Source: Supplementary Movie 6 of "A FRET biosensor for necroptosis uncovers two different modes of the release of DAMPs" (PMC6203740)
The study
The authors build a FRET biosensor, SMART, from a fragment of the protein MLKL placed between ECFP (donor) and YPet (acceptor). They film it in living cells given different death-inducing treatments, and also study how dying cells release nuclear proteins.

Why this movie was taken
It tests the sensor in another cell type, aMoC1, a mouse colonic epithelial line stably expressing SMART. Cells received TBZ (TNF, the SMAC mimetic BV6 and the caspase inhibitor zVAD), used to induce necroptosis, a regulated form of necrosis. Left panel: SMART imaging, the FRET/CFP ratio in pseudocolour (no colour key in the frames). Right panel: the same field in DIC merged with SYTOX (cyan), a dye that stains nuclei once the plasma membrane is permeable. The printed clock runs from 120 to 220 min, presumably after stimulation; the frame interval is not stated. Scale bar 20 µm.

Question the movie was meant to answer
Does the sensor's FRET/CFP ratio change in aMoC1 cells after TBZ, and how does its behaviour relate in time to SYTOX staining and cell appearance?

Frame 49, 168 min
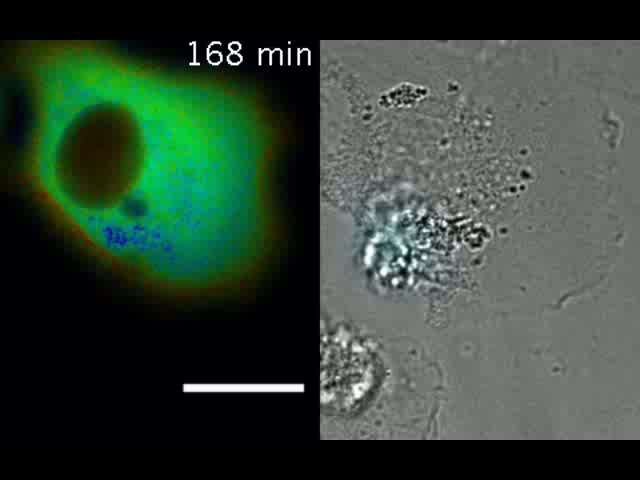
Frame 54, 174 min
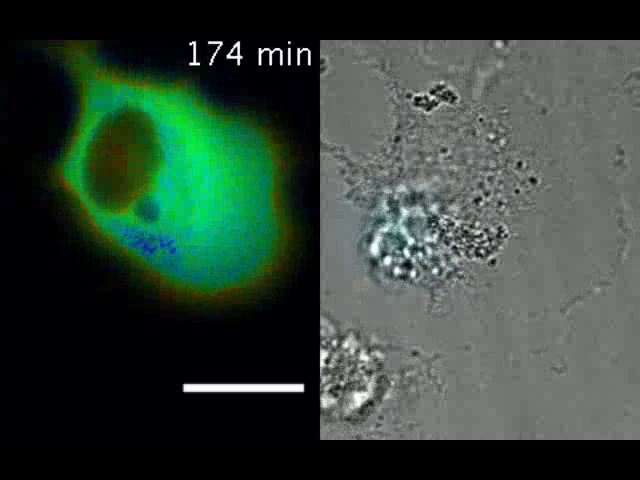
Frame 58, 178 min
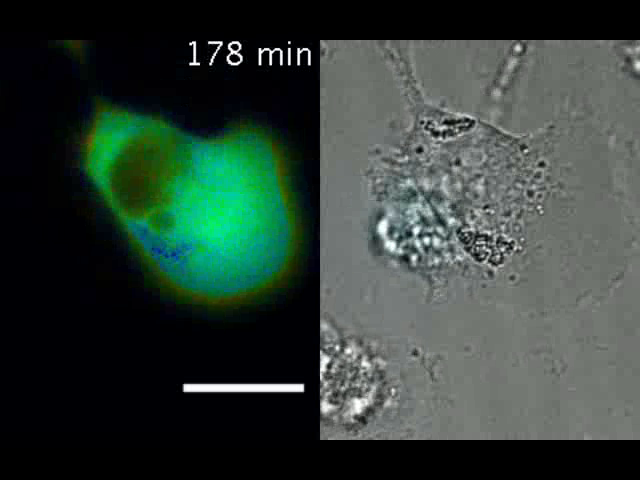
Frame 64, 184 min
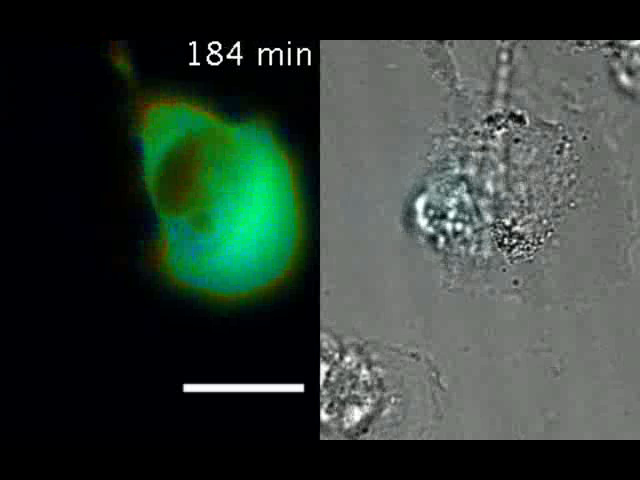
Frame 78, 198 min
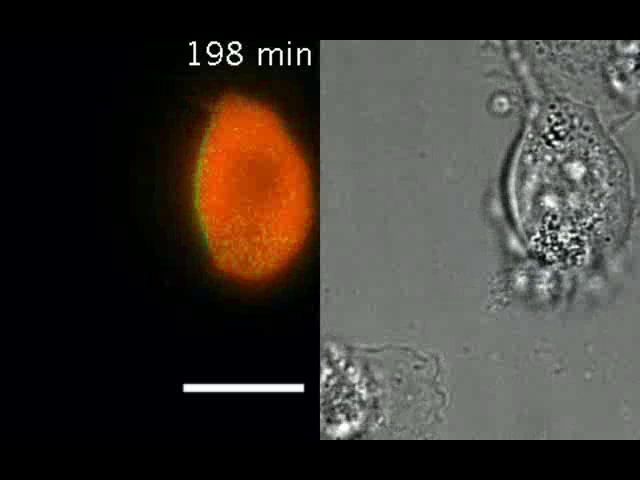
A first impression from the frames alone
The cell retracts and partly rounds before the abrupt sensor response. Seen: from about 170 min the rear pulls in, the margin curves taut between anchors and area falls. The cell-wide step starts only at about 188-190 min. Inference: actomyosin contraction or loss of adhesion may lie upstream of, or parallel to, MLKL engagement in this epithelial cell. It could even favour necroptosis by concentrating cytoplasm or freeing membrane. Unrelated detachment after the neighbour withdrew is equally possible. The order is clear, but from one cell.

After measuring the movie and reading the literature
A dying gut cell retracts before sensor switches
In the one mouse gut cell filmed, the rear pulled in and the outline halved in area between about 170 and 182 minutes, before the death sensor began its steep rise at about 187-190 minutes; this lead was not repeated in an L929 cell and was unclear in a fibroblast, so a link between retraction and death is untested.

First, what is missing: there is one aMoC1 cell under TBZ, no untreated aMoC1 movie, and no perturbation of adhesion, myosin, RIPK or MLKL. A causal reading cannot be tested here.

The cell is spread against an already SYTOX-positive dead cell. In 1 of 1 cell, the first reader's order is real. The silhouette falls from 1222 µm² at 170 min to 623 at 182 min, starting at 169.5 min by broken-stick fit; the steep hue change starts at 187-189.5 min, with 190 min the first clearly separated point. Five thresholds all show the area loss, and DIC shows the rear withdrawing, fibres and a concave margin. 'Partly rounds' is weaker: the outline first becomes concave and compact only by about 186 min.

The thick front advances at about 0.3 µm/min from 146 to 188 min while the rear comes in at about 1.2 µm/min from 170 min. This resembles a cell releasing its tail after its neighbour withdrew. Against this, the front had moved back before 146 min, the cell never respreads, and my drift check failed.

'Before the sensor response' also needs narrowing to 'before the steep rise'. Hue drifts slowly toward higher ratio from 120 to 162 min, with a one-point dip at 168 min, and the authors' curve creeps up and has a bump near 176 min, during the retraction. Low early sensor activity cannot be excluded. The colour plateau at 198 min is display saturation; the published ratio continues to about 210 min.

A clear lead is seen in 0 of 2 other necroptosis movies. The L929 outline lost 3-7% by ratio onset. The MEF is unclear: gaps open at about 110-118 min as the ratio starts to climb, though an unreliable dark-area measure rose earlier, from 86 min. By eye, apoptotic, CCCP-treated and TBG-treated aMoC1 cells round without a comparable rise, so rounding is not sufficient.

Supp Fig 4c plots ratio and SYTOX but no shape, and its images begin at 190 min, after the retraction. The nearest opened paper describes ROCK-dependent rounding after adhesion loss; actin-dependent MLKL transport is also known. Only the order in this one cell is left as new.

My reading: a true observation, most likely ordinary rear release or partial de-adhesion alongside death signalling, about even odds; an early TBZ effect on adhesion or contraction is the main rival.

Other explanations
(1) Early effect of TBZ on adhesion or contractility, upstream of or parallel to MLKL (about 28%). For: large area loss, no respreading, partial adhesion loss is known to drive ROCK-dependent rounding with retraction fibres. Against: no perturbation; L929 does not show it. (2) Low early sensor or RIPK3-MLKL activity precedes and drives retraction (about 16%). For: hue drift before retraction, creep and 176-min bump in the published curve. Against: drift is small and could be thickness, background or bleaching; hue goes the other way at 176-178 min. (3) Contraction promotes necroptosis by concentrating cytoplasm or freeing membrane (about 5%): untested; rounding alone does not raise the sensor in the apoptosis, CCCP and TBG cells seen. (4) Artefact of display, threshold or field edge (about 1%): five thresholds and DIC agree; hue moved away from higher ratio (145.6 at 170, 153.6 at 178 min) while area fell, so thickness would not fake the step.

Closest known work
Nearest: PMC10165398 (opened in passages): HeLa cells losing adhesion round over about 15 min through ROCK and actomyosin, leaving retraction fibres. Same: time scale, fibres, area loss. Different: enzymatic detachment, no death. PMC7305196 (opened in passages): MLKL reaches the plasma membrane by a Golgi-microtubule-actin route in HT29; inhibitors reduce lysis. Different: the passages give no whole-cell retraction before MLKL engagement. PMC9722793 and PMC6551708 (opened in passages): SMART follow-ups; passages give no retraction timing. PMC6203740: source. Vanden Berghe 2010 on necroptotic disintegration was seen only in a reference list, not opened, and could contain relevant timing. What is left as new: the 17-20 min order between retraction and sensor step in one aMoC1 cell.

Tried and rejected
Threshold or display artefact: rejected, five thresholds and DIC agree. Thickness faking the ratio step: rejected, hue moved the other way while area fell. Rounding as sufficient cause of the sensor step: against it by eye in apoptosis, CCCP and TBG cells, not measured. MEF dark-area and row-scan edge measures: unreliable (dim neighbours count as gap, nucleus and blur disturb the edge), but the dark-area measure pointed toward an early lead and is reported. L929 area was taken in a fixed box, so edges may be clipped. Drift check: failed. First measurement script crashed, rerun.

